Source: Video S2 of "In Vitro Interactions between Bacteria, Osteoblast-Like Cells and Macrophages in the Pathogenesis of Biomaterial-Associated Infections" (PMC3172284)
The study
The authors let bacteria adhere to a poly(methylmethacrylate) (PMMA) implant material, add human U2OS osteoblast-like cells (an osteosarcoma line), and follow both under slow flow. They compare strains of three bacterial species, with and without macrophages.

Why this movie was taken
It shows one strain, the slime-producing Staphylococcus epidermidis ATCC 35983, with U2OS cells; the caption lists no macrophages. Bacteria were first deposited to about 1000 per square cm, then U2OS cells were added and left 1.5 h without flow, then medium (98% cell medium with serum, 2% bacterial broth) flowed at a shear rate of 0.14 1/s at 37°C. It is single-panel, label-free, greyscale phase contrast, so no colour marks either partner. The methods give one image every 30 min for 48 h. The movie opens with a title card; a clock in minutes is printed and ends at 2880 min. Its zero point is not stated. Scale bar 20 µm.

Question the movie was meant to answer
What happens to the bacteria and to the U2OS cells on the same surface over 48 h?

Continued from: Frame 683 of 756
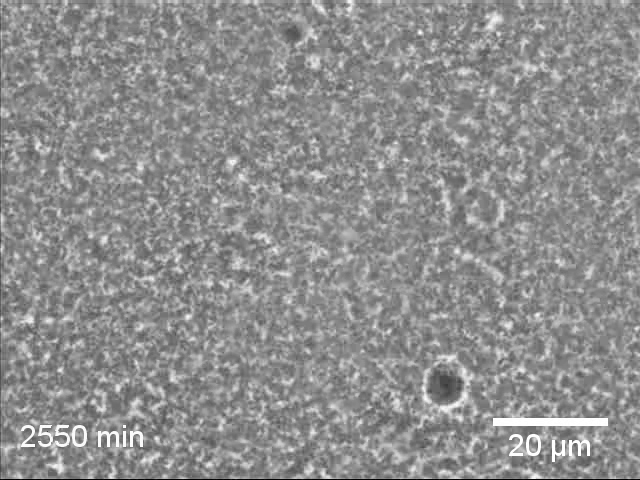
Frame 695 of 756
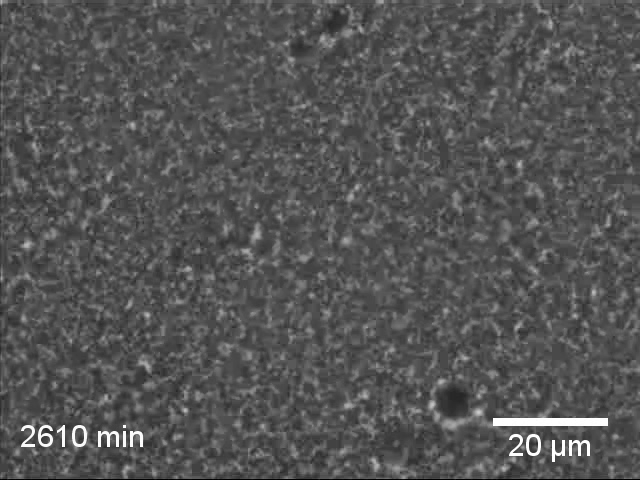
The staphylococci keep the surface through 2610 min, and no spread U2OS cell emerges from their carpet. Its small aggregates, including a beaded arc above the lone sphere, lose their earlier pattern, which could mean cocci rearranging within loosely bound slime; the darker, softer image makes that uncertain and prevents a growth estimate.

The lone U2OS sphere and the dark body near the upper edge move about 3 µm in nearly the same direction. Such matched motion suggests field drift, or perhaps a bacterial layer carrying both, rather than cell migration. The shift also brings a second dark body into view beside the first, so what I called a possible remnant was more likely one member of the joined pair, its partner lying just outside the field.

The sphere's smooth rim breaks into bright beads, perhaps cocci clustering against it, but a similar roughness reversed after 2310 min. None of these bodies flattens, so restored adhesion remains unsupported.

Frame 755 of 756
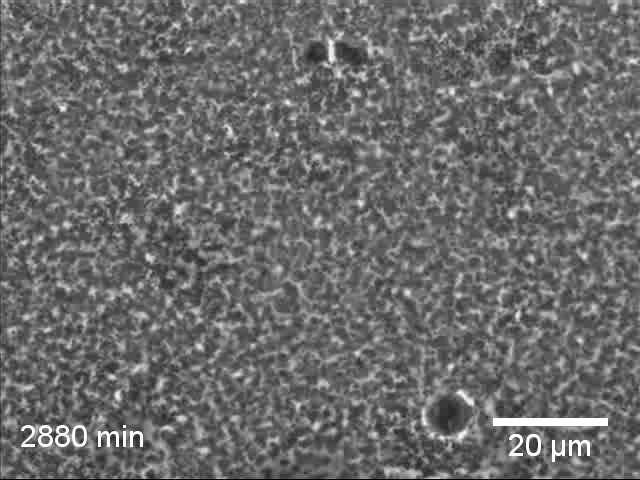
The staphylococci end the 48 h holding the whole visible surface, and no spread U2OS cell has re-emerged by 2880 min. Their carpet looks coarser and more net-like from 2730 min, with a dark granular patch at centre left by 2850 min. Cocci could be piling up and clumping within slime, but the brighter, sharper-contrast images could exaggerate this. Images repeat at 2610-2700, 2730-2820 and 2850-2880 min, leaving only two new views and no growth rate.

The joined pair is now fully in view and turns by about 40 degrees while staying together, and the lone sphere shifts 2 to 3 µm. Its beaded rim becomes smoother again, so that roughness was no lasting sign of decline. The pair's bodies are only about 4 to 6 µm wide, which fits shrunken cells or remnants, though bacteria may hide their edges.

Here U2OS cells first spread and divided amid growing bacteria, then lost visible territory. Toxins, acidification or nutrient depletion could explain that, but the movie cannot identify the cause or exclude hidden living cells.

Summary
Staphylococci and U2OS cells compete for PMMA: cocci need only attach and divide, whereas human cells must adhere, flatten and hold territory. About 16 mostly round U2OS cells were present at 0 min, with no clear bacterial colony. One had divided by 240 min and several were spreading by 450 min; another division followed by 660 min. Cocci rose modestly to 720 min, roughly doubled by 780 min and were three to four times as many by 900 min, in grape-like clusters. U2OS cells nevertheless kept spreading and changing shape until about 1530 min, among dense cocci. From 1590 min their margins came and went, partly with focus; curved edges at 2190 min suggest some sheets persisted. From 2250 min no spread cell was distinguishable, and cocci carpeted the field to 2880 min, with only a lone sphere and a joined pair visible. Bacterial growth, supply by flow and aggregation probably all contributed; slime, toxins and acid were not visible.

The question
The movie answers partly. The bacteria clearly win the visible surface: scattered specks at 450 min (frame 245) become dense cocci by 1620 min (frame 493) and a continuous carpet by 2880 min (frame 755). U2OS cells initially adhere, spread and divide despite them, then lose visible territory. When, how and whether they all die is not resolved: faint edges at 2190 min (frame 609) suggest late persistence, and focus changes and bacterial cover could hide thin living cells. A new picture appears only about hourly, and every two hours from 2370 min, so event times are upper limits. One small field, without a bacteria-free control or viability marker, cannot show that bacteria caused the loss.

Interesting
First, U2OS cells kept remodelling for roughly 12 h after the bacterial surge, and no wave of blebbing was seen. The paper's Staphylococcus aureus movie (Video S1) looks opposite: between about 1320 and 1560 min spread cells retract, round and bleb while bacteria sit in a few compact colonies and much plastic is bare. Surface takeover and cell killing may thus be separate; S. aureus probably acts through secreted products, S. epidermidis more by occupation or slow deterioration. I am confident of the contrast between these two fields, not of its cause. S. epidermidis peptides can injure human keratinocytes (PMC10586132). Live-cell death and pH reporters, with cell-free culture medium compared against contact, would test it.

Second, areas beside cell edges looked less speckled at 2190 min. Spread cells may exclude cocci, cover them or take them up; uptake of S. epidermidis by osteoblastic cells is measurable in other work (PMC3696042). Focus could also mislead. Confidence is low. Confocal stacks with labelled bacteria and membranes, plus protection assays using an antibiotic that spares internalized bacteria, would separate these.

Third, a sphere stayed round, apparently for the whole 48 h, changing position without lysing, whereas another sphere probably flattened after about 14 h. The lasting one may be dead and trapped in biofilm, or alive and denied adhesion once bacteria took the plastic. I am confident it never visibly flattened, less so of its continuous identity. Viability dyes and rescue onto clean, serum-coated PMMA would test this.

